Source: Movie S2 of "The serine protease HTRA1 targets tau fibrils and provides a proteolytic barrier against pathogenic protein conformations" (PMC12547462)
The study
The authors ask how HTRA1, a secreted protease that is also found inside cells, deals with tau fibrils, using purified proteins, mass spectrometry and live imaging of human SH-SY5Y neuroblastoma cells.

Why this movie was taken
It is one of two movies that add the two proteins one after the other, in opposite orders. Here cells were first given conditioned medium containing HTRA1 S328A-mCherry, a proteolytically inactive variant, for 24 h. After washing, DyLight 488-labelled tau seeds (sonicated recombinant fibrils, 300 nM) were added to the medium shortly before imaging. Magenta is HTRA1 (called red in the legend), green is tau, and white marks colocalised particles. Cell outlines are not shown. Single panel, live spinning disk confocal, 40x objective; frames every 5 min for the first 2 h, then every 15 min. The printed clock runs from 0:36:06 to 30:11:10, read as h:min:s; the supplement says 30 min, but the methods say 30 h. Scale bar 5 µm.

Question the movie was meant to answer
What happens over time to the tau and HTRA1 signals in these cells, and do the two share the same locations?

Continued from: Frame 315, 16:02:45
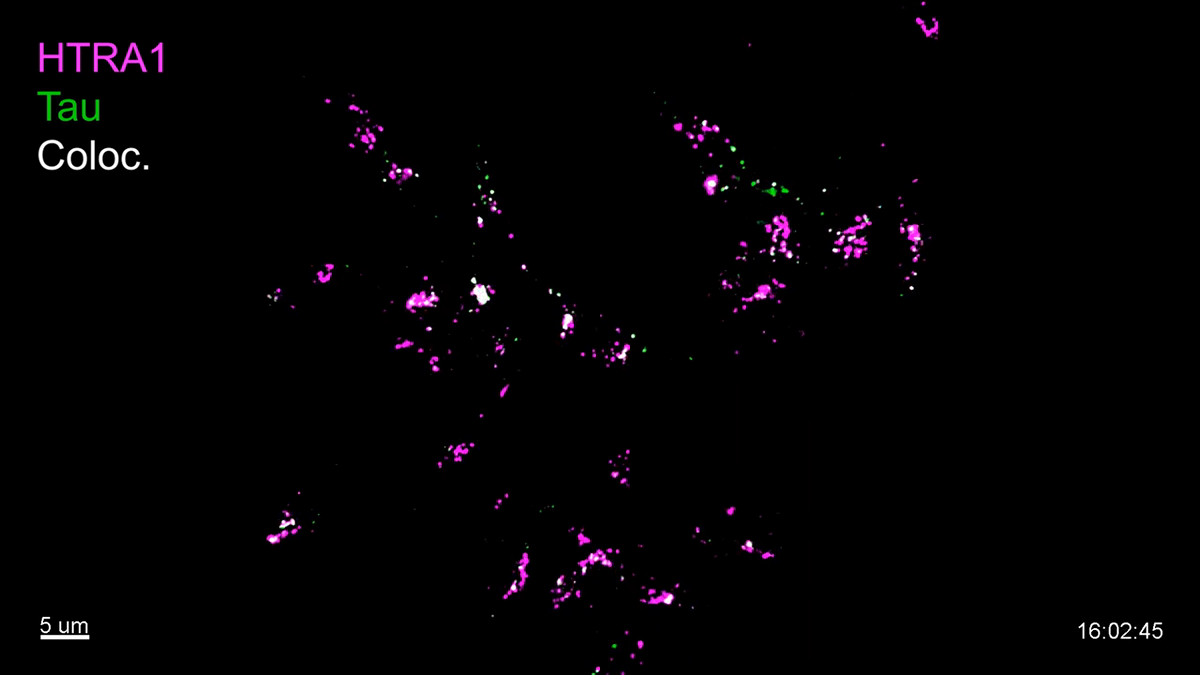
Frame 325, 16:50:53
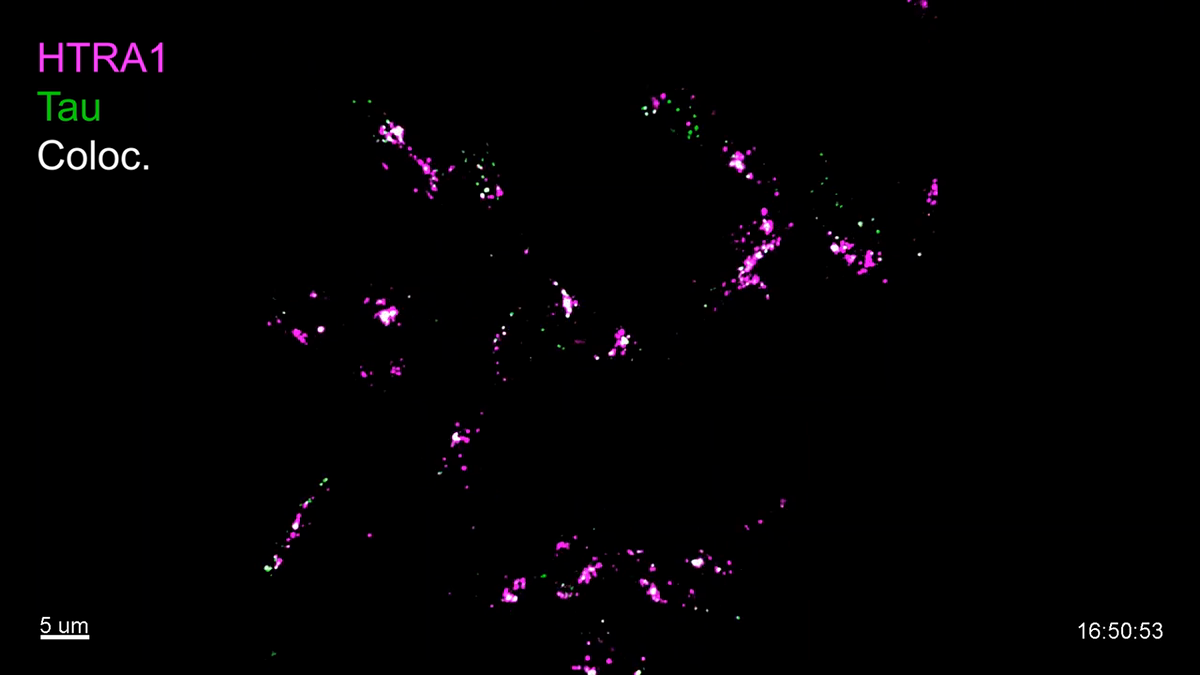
The cell that had packed its cargo into one tau-rich mass loses it within about 25 minutes, HTRA1 and tau together. The mass is still compact at 16:08, smaller at 16:14 and absent by 16:26, leaving only scattered specks. Selective tau breakdown would have spared HTRA1, so the cell probably rounded up and left focus, or its organelles dispersed. This makes rounding, perhaps for division or detachment, a stronger explanation for the earlier compaction than I allowed.

Elsewhere, delivery continues. In the upper-left cell, separate tau lies beside the HTRA1 cluster at 16:14, and a strong colocalised patch is there by 16:26 and persists, consistent with tau-bearing endosomes fusing with HTRA1-loaded endolysosomes. The cell left of the vanished mass also shows a distinct patch by 16:50.

The lower-left cell draws its stores into a line with tau toward both ends, probably along an elongating process. At the upper right, the two clusters separate, yet several tau particles remain free beside the upper one, so seeds are still incompletely delivered.

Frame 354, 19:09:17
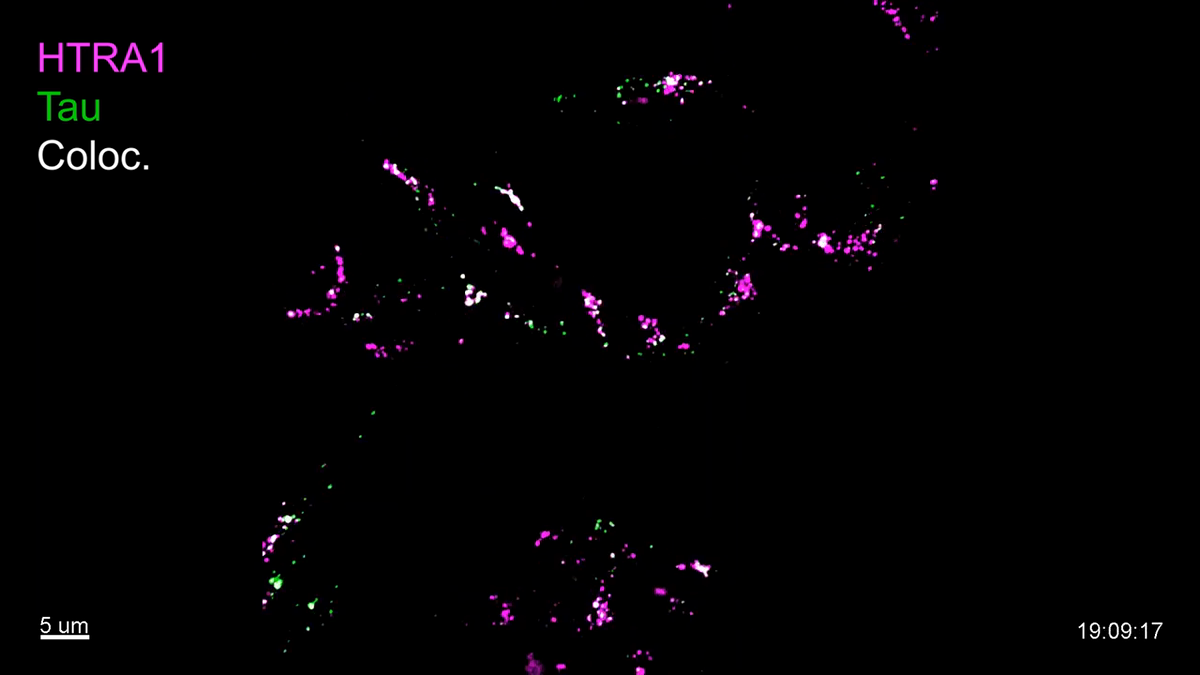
Tau-rich and tau-poor HTRA1 stores now separate, so delivery is uneven even between adjacent compartments. In the upper-left area, scattered tau specks at 16:50 give way to colocalised patches touching an HTRA1 cluster by 17:14. From 18:21 these patches pull away, and by 19:09 they form a strongly colocalised rod above a mostly tau-free HTRA1 cluster. Two neighbouring cells moving apart, or one cell separating endolysosomes of different cargo load, would explain this.

A compact tau-rich cluster appears by 17:14 near where the earlier mass vanished and persists to 19:09. If it is the same cell, this favours rounding or focus loss over clearance.

At the upper right, two HTRA1 stores draw together by 17:39 and look like one colocalised group at 19:09, while separate tau still trails beside it. In the lower-left cell, separate tau fluctuates, then remains as larger particles beside colocalised patches. These are probably undelivered endosomes or surface aggregates, or tau in a neighbour with little HTRA1. HTRA1 itself shows no general loss.

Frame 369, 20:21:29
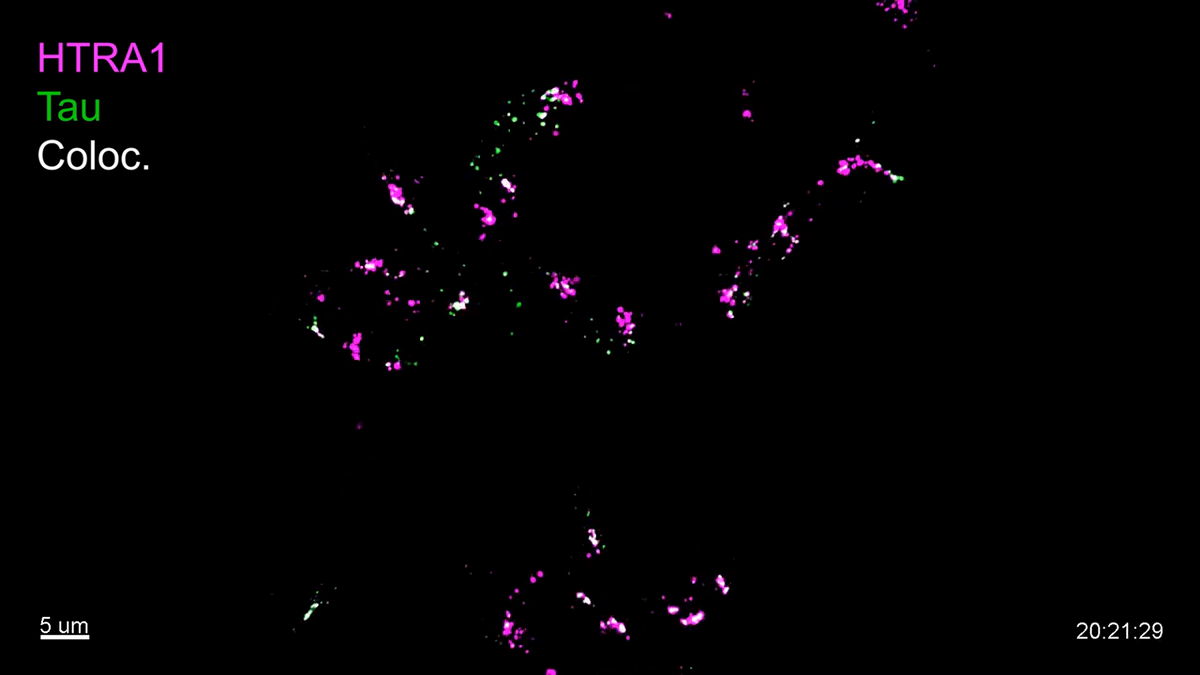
Tau accumulation levels off across the field: its signal has risen no further since about 18 h, so uptake and delivery are now probably balanced by loss, spreading or movement out of view. The bottom cells show this plateau. They rearrange rather than catch up, with a colocalised patch forming at their upper edge by 19:45 and overlap in most clusters at 20:21, yet about a quarter of their HTRA1 area has carried tau since roughly 17 h.

The lower-left group splits by 19:21. One part, rich in both proteins, travels toward the left-hand cells and stretches into a chain by 19:57, with tau strung ahead of it. By 20:09 its main store is a small HTRA1 spot with no visible tau, and it is barely detectable at 20:15 to 20:21; leaving focus is likely. Tau particles with little HTRA1 stay behind. This strengthens the idea of two cells with different HTRA1 loads, although a retracting process or abandoned surface aggregates could look similar.

The upper-centre cell's HTRA1 stores shift toward the tau particles strung out ahead of them, and colocalised patches lie along that side by 20:21. A crawling cell with tau-bearing endosomes in its leading process would explain this. Overlap in the central cell strengthens until 20:09, then falls while HTRA1 remains, so dispersal, focus or local tau loss stay possible.

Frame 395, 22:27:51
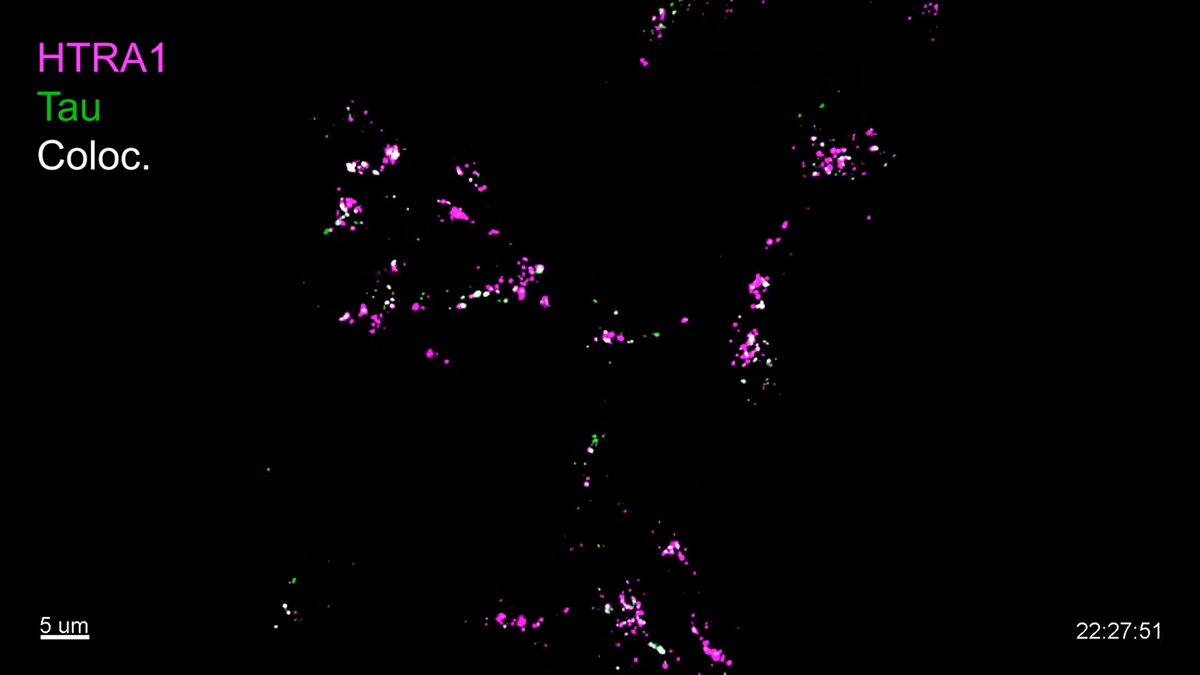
The cells keep regrouping their shared stores and concentrate tau locally, but the field as a whole no longer gains it: tau signal slips by about 15% since 20 h while HTRA1 area is unchanged. In the upper-left cell, scattered tau and HTRA1 puncta at 21:03 gather into a strong colocalised patch by 21:21. Colocalised patches remain there at 22:27, and the store below also gains overlap. Inward transport and endolysosomal clustering would explain this, with the seeds staying for at least an hour.

The upper-right cell does the reverse: its HTRA1 arc compacts by 21:03, then opens into a broad field of separate puncta, many carrying tau, by 22:27. The cell probably flattened or dispersed its endolysosomes without losing cargo. The upper-centre cell moves to the edge of the field and partly out of it.

Below the left-hand group, the store that had travelled up from the lower left and faded brightens again from 20:27, and by 20:39 it is a compact mass rich in both proteins. Recovery at the same place favours a cell, perhaps rounded, passing through focus. Its tau dropped from view before its HTRA1 and came back, a warning that overlap can vanish without degradation. It shrinks again to a few HTRA1 puncta after 21:21. The lower-left tau rod also breaks into sparse specks, so local tau loss there cannot be excluded.

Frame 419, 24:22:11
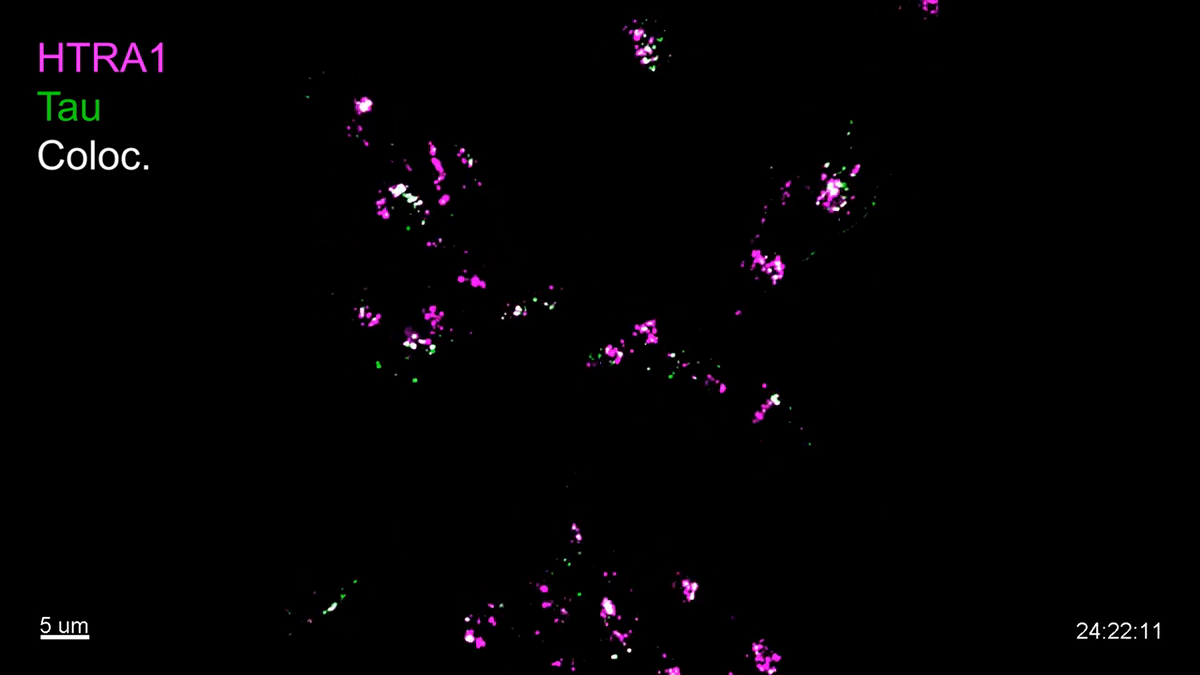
The cells keep tau and HTRA1 together as they move and reshape, and the upper-left cell gains overlap beside a separate tau store. A tau-rich rod sits on the outer side of its HTRA1 cluster from 23:03 and is gone from there by about 23:52. The cluster already shows a colocalised patch at 23:46, while the rod is still separate, and a stronger one by 24:04. The rod may have been drawn in and added to it by inward transport and endolysosomal fusion, but it cannot be the patch's only source; local clustering, or a neighbouring cell's organelles moving in, would also serve.

The lower right-hand store separates from its partner and stretches, with tau and colocalised spots trailing on its outer side. Meanwhile HTRA1 leaves the left-hand chain and pairs with the central store by 24:22, and a string of HTRA1 and tau puncta extends toward the right-hand cell. Elongating processes probably carry these organelles; transfer between cells cannot be judged without outlines.

The upper-right cell regathers its dispersed, tau-bearing stores. The upper-centre cell returns with overlap intact, and some overlap reappears at lower left, weakening the case for tau loss there. HTRA1 shows no general decline, and the field's tau signal holds steady.

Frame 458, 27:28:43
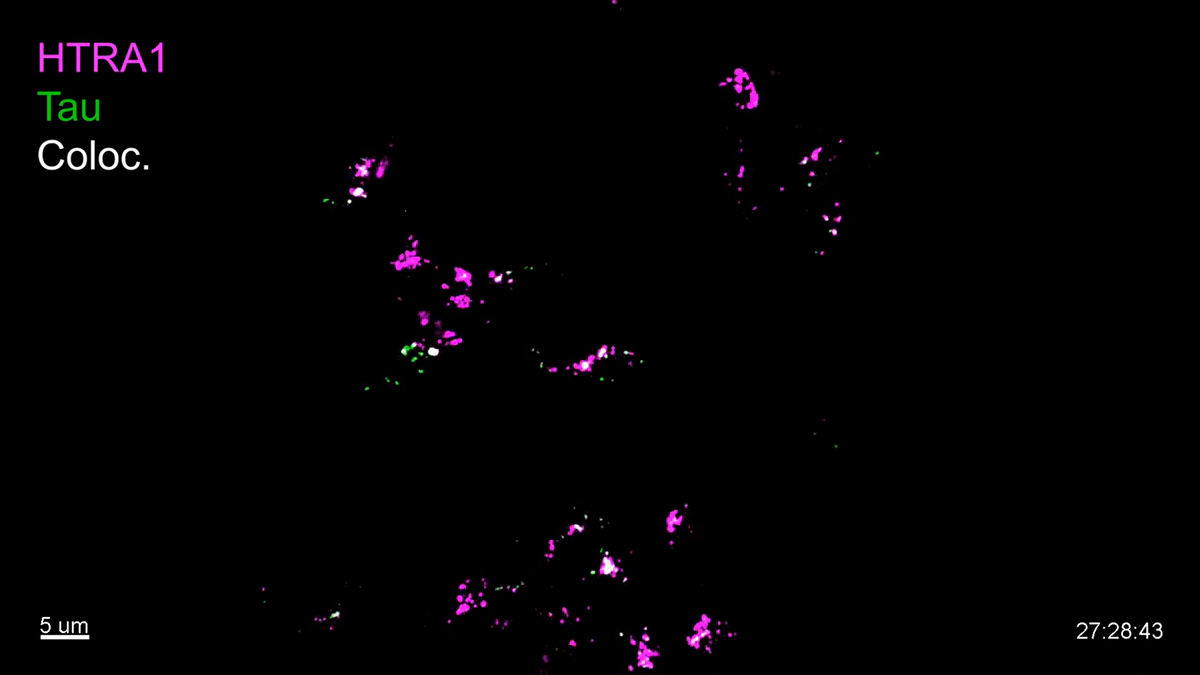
Tau now declines across the field while most HTRA1 stays. Tau signal falls by about 40% between roughly 25 and 27 h against about 12% for HTRA1, and the share of HTRA1 area carrying tau drops from about 31% to 20%. Cells leaving view account for part of this, but overlap also thins in the left-hand stores. Lysosomal breakdown by endogenous proteases, dispersal below detection and dye bleaching remain possible; bleaching alone would not readily explain such a drop after hours of steady signal.

Partitioning stays uneven. At the upper right, the two stores meet by 25:22, with tau gathered on one side, then part from 26:28. One becomes a compact, nearly tau-free HTRA1 cluster by 27:28, while the other thins to scattered puncta, a few still colocalised. Two cells with different tau loads passing each other would explain this, though one cell sorting its organelles is possible.

The central cell shows a likely delivery: separate tau lies along its HTRA1 store at 26:58, and by 27:28 the store carries colocalised patches with less free tau beside it. At lower left of the left-hand group, tau repeatedly packs against HTRA1 and spreads again, so those contacts are not stable.

The right-hand cell still holds a bright shared patch at 26:16, then loses both signals together, which suggests departure or focus loss. A bottom cell retains strong overlap throughout.

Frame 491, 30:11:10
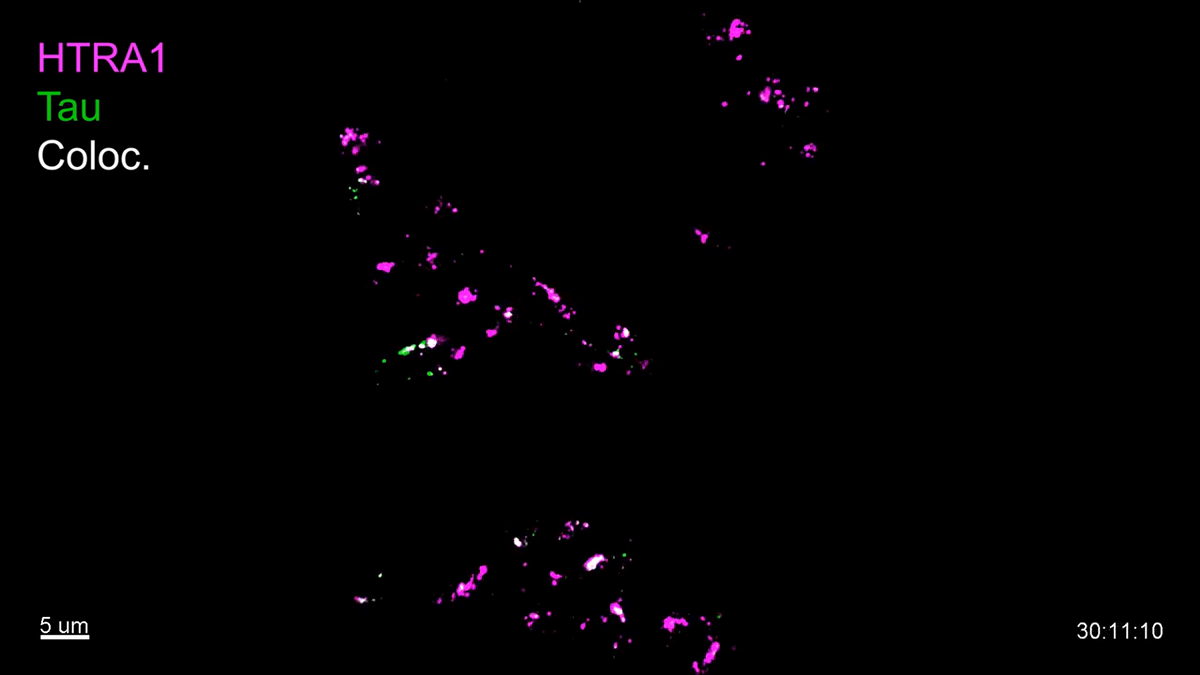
The cells end the movie still holding both proteins, but with much less tau than at its peak: about 16% of HTRA1 area carries tau, against about a third at 18 h. The decline has largely levelled off since 28 h, so a smaller tau pool remains. The bottom cell keeps a strongly colocalised patch that elongates by 28:52 and persists to 30:11, so its tau cargo is retained for hours.

The central cell's store disperses by 27:52. A straight row of puncta then links it toward the left-hand group from 28:22, with overlap at its far end, and breaks into separate groups by 30:11. Organelles moving along a transient process would explain this.

In the left-hand group, loose tau draws into a string tipped by a colocalised patch, yet much remains HTRA1-poor, so delivery there stays incomplete. The upper-left cell loses most overlap after 29:41 while retaining HTRA1; dispersal, focus or local tau loss all remain possible.

Over 30 hours, tau comes largely to share pre-existing HTRA1 stores and then falls well below its peak, while HTRA1 falls less. This fits convergence in endolysosomes followed by net tau loss from view. It shows neither direct binding nor what active HTRA1 would do.

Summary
SH-SY5Y cells preloaded with inactive HTRA1 S328A receive tau seeds, and their endocytic system probably brings the second cargo to compartments already holding the first. At 0:36 HTRA1 fills clustered puncta resembling perinuclear late endosomes and lysosomes, with almost no detectable tau. Only faint specks overlap until about six hours; distinct tau patches then form within HTRA1 clusters by 7 to 8 h. More cells follow from 9 to 16 h, and separate tau particles become common beside the stores. Some precede new overlap, as at 10:01 to 10:13, suggesting inward transport and fusion, though fusion is not resolved. Tau peaks at about 18 h, when roughly a third of HTRA1 area carries it, and stays fairly high until about 25 h. Its signal then falls, ending about 60% below the peak, while HTRA1 falls by only about a quarter. Meanwhile, clusters travel, stretch and regroup, probably through crawling and microtubule transport. At 30:11 HTRA1 remains in discrete stores, a few strongly tau-positive and many nearly tau-free.

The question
The movie answers this largely. HTRA1 is present from the start (0:36:06), and tau accumulates later, mostly in or beside HTRA1 stores (11:13:56, 16:02:45, 20:21:29); most detected tau overlaps HTRA1. Sharing is incomplete: most HTRA1 area carries no tau even at the peak, and some tau stays separate at 30:11:10. Tau rises, plateaus and then declines relative to HTRA1, whose puncta keep their brightness. Cells leaving view, focus and dye bleaching contribute an unknown part, so the decline is not a measured degradation rate. In the opposite-order movie, tau loaded first falls by about 90% while inactive HTRA1 accumulates, whereas tau puncta in the PBS control cover a similar area at the end; fields and processing differ, so this is only suggestive. Shared locations do not show binding, and endolysosomal identity is inferred; the supplement calls this HTRA1 cytosolic. With no matched HTRA1-free cells receiving tau second, the movie cannot show whether HTRA1 alters tau's fate. Hours rest on the printed clock, whose even steps of about 6 min differ from the stated schedule.

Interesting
First, cells take roughly six hours to build distinct tau patches. Slow uptake, slow fusion or a detection threshold could cause this; visible HTRA1 also expands by about half between 5 and 8 h, so a focus change may contribute. The delay is clear, its cause uncertain. Pulse-chase with surface quenching, plus Rab5, Rab7 and LAMP1 markers, would separate these steps.

Second, tau-rich, HTRA1-poor particles persist near HTRA1 stores, including the lower-left rod around 20:21 and the left-hand string at 30:11. They could be surface aggregates, a separate endosomal population or cells with little HTRA1. I am confident they exist, but not where they lie. Membrane labelling, trypan blue quenching and correlative electron microscopy would tell.

Third, tau falls after about 25 h although the tagged HTRA1 cannot cut it. Endogenous lysosomal proteases are the likeliest agents, with mCherry outlasting its partner. Inactive HTRA1 might also loosen fibrils, as S328A does to alpha-synuclein fibrils without proteolysis (PMC10948756), but this is a guess for tau here. The fall in displayed signal is clear; its cause is not, because cells also leave and one store lost its visible tau by 20:09 and regained it by 20:39. Single-cell tracking in full volumes, with and without lysosomal inhibitors, a bleaching control and cells without HTRA1, would test this.

